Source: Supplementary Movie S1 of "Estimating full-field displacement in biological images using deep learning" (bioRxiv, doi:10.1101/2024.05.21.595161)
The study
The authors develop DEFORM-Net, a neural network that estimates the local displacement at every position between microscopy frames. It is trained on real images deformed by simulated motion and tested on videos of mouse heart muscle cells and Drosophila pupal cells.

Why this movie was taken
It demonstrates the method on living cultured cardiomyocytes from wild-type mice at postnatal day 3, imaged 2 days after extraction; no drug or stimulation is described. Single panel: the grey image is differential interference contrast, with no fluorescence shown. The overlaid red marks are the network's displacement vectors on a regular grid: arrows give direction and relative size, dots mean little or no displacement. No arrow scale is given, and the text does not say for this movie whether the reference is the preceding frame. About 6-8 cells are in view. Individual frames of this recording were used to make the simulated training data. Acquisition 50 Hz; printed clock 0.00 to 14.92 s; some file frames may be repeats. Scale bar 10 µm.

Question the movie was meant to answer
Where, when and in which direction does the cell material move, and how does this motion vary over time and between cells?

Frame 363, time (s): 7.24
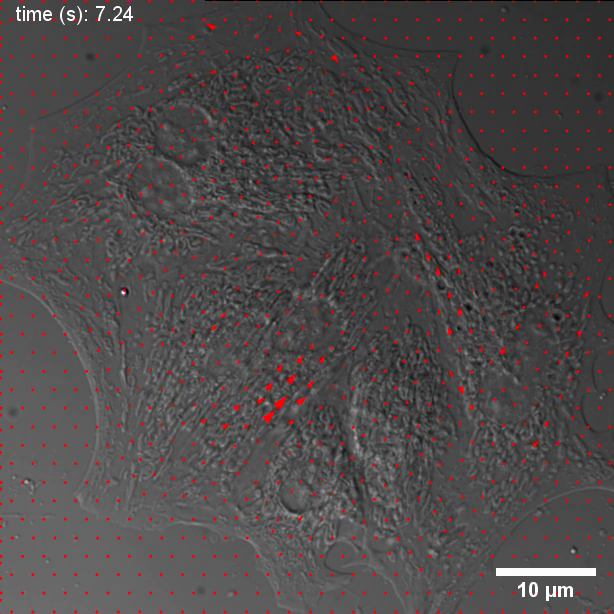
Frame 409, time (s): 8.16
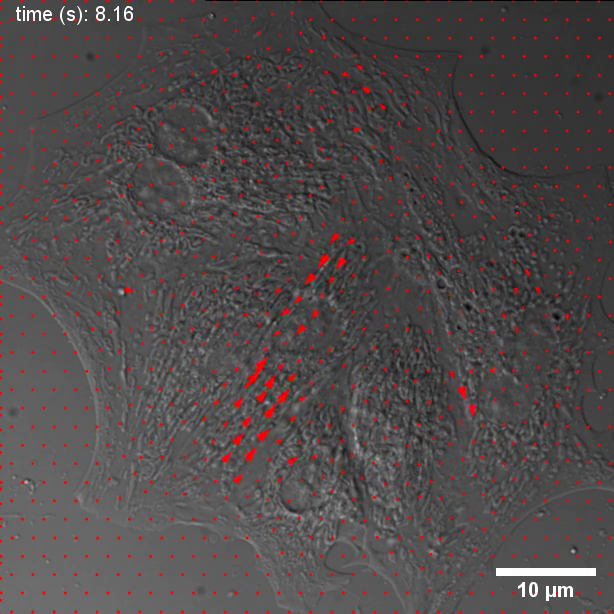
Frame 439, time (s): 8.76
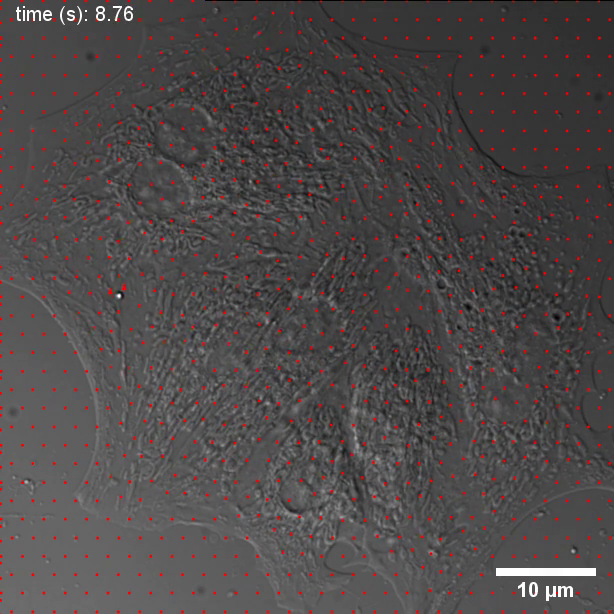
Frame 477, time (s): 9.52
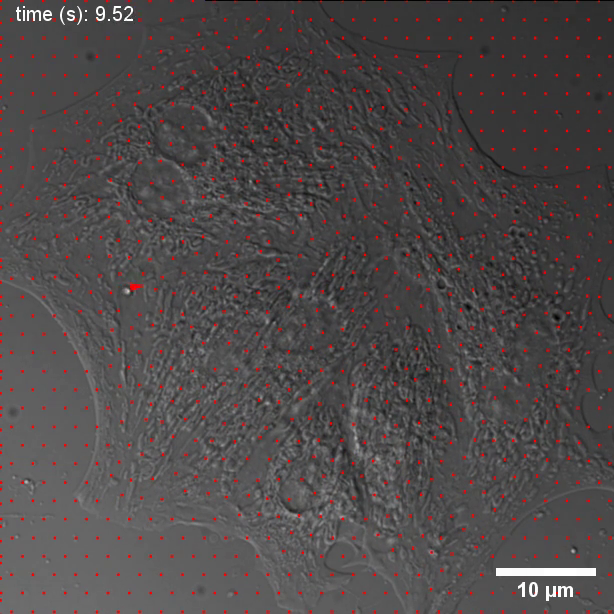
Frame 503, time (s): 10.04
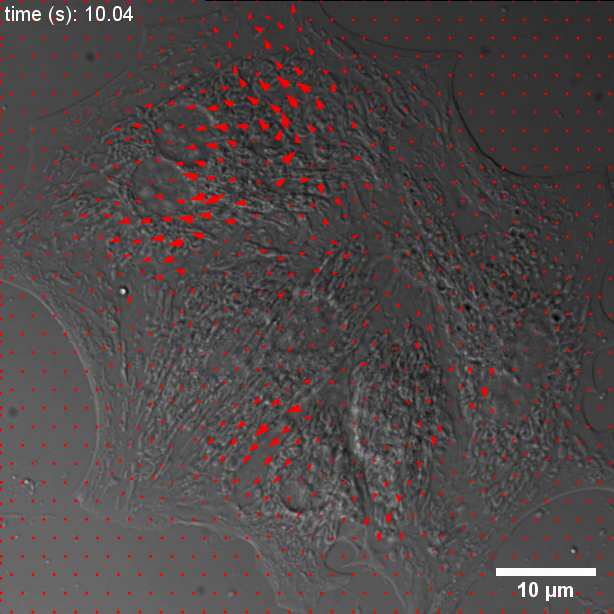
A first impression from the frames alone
The solo contraction is a natural test showing weak mechanical coupling and no reset of the beat. Seen: the oblique cell shortens strongly at 8.16 s without visibly dragging the adjacent compact cell. The next shared beat still comes at 8.80 s, 1.04 s after the previous one, matching the intervals around it. Inference: if a nearly full stroke cannot move a touching neighbour, tugging contributes little to the compact cell's motion in shared beats, so electrical coupling explains synchrony better. The unshifted rhythm suggests the event neither excited its neighbours nor reset the pacemaker. The earlier notes left mechanical pulling open; this event constrains it.

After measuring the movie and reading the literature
A late twitch that hardly pulled its neighbour
A small after-beat twitch in one heart cell leaves the neighbour named by the first reader still, but late twitches followed all 13 beats measured and this one's motion nearly died out before the neighbour's border, so it cannot show how the cells keep time together.

The tests that could settle the cause and the coupling (calcium imaging, sarcomere tracking, traction force, gap-junction block) cannot be run on this movie. What follows is motion only, in one cluster and 13 beats.

Heart cells in the cluster beat together about once a second. The first reader singled out 8.16 s, when the oblique cell seemed to contract alone while the compact cell beside it stayed still, and argued that cells hardly pull on one another, so electrical coupling must keep them in step.

I masked the arrows and measured the grey image. The movement is real: the lower half of the oblique cell travels up to 2 px (0.2 µm), while the middle of the compact cell moves 0.05-0.14 px, within noise. Artificial shifts there were recovered, so a 0.2 px drag would have shown.

The surrounding description is less accurate. The cell first stretches beyond rest, so relative to rest it shortens only about half as much as in a beat. Two regions to the right move at the same time. Late shortening follows 13 of 13 beats, over-extension preceding it in 12; this event is the largest. The authors' trace shows small bumps after each beat, undiscussed.

The inference fails. Motion falls from 1.97 px to 0.09 px over about 6 µm, before the compact cell's border, so the border was hardly pulled and stillness beyond it measures little. The cell between them did move. The compact cell's ends converge in shared beats, so it contracts actively, and none of this separates electrical from mechanical triggering. Mechanical pacing through elastic gel is published and slow. The 1.04 s interval is correct, but with a late event in every cycle there is no event-free comparison.

Some results go against a strictly confined twitch. The strip before the border stayed under 0.2 px in only 6 of 13 events and the compact middle in 11 of 13; weak transmission or blur remains possible. The compact cell had its own late peak in 2 of 13.

The best explanation is local late-relaxation motion like that reported in stem-cell-derived cardiomyocytes and neonatal rat cells. Its cause is inferred; a calcium wave remains open, and usually only one late peak is seen, so it is not a sustained oscillation. Late motion was not locked in any of 15 region pairs. That hints that relaxation is private to each cell, but 13 beats at 25 frames per second make it a weak negative.

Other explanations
1. Weak mechanical coupling, hence electrical synchrony (first reader), as something this event demonstrates: about 8%. For: compact middle still in 11 of 13 late events. Against: the border was barely pulled and the nearer mononucleate cell moved. Electrical coupling may be true on other grounds.

2. Local calcium wave or delayed after-contraction: about 25%, a sub-case of the best explanation. For: local, late, variable in size. Against: 13 of 13 beats at a narrow latency, over-extension first in 12 of 13. Untested.

3. Passive recoil, or opposed cells relaxing unequally and stretching one another: about 10%. For: over-extension comes first. Against: in 15 pairs of six regions (oblique and compact shortening, binucleate cell, three strips or patches) none of the late velocities is locked within 40 ms (smallest p=0.11). Low power: 13 beats at 25 fps.

4. Network or overlay artefact: about 2%. Against: independent flow on masked grey frames shows it while nearby material is still.

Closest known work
Nearest: PMC13574337 (opened by keyword), human stem-cell-derived cardiomyocytes on gels. Same: rapid length oscillations (3-4 Hz) and over-extension at the end of contraction, more on stiff substrates. Differs: single labelled sarcomeres in micropatterned cells; there the oscillations cancel at myofibril scale, whereas here motion is visible over several micrometres. That point counts against a simple match.

PMC7687892 (opened by keyword), neonatal rat cardiomyocytes: fast oscillation (minor 5.1 Hz peak at 37 °C, about 7 Hz at 41 °C) on the slow calcium beat. Differs: continuous and heated; here almost always one late peak (one in 11 beats, two in 2 of 13), so 'oscillation' is a loose word.

PMC5797104 (opened by keyword): reports Nitsan et al., mechanical synchronisation on elastic gel without contact, with pacing taking about 15 min. One twitch on a dish cannot exclude that.

PMC9541716: abstract seen in search only.

Left as new: only the description of late motion after 13 of 13 beats in one cell of a mouse cluster, seen label-free. Searches returned no paper using a late twitch as a border test.

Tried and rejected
- Line kymographs: too coarse for 1-2 px at 25 fps.
- Late amplitude or latency against interval: rho -0.44, p=0.16; rho 0.06, p=0.86; 12 intervals at 40 ms resolution.
- Late-velocity regression on the oblique cell with shuffled beats: compact middle, bottom and left within null, top 0.081 against maximum 0.092; mononucleate (0.24 against 0.14) and left fibres (0.065 against 0.039) exceed it. Some motion therefore does leave the core.
- Swing against motion of the mononucleate cell across events: rho 0.30, p=0.32; compact edge rho -0.19, p=0.54. The first does not back dragging from beat to beat, although the regression does.
- Pairwise locking: 0 of 15 significant.
- Compact cell's own late shortening peak of prominence 0.3 px: 2 of 13 beats (11.0, 14.0 s), so it is not always quiet.
- Drosophila movies: no use as a control.

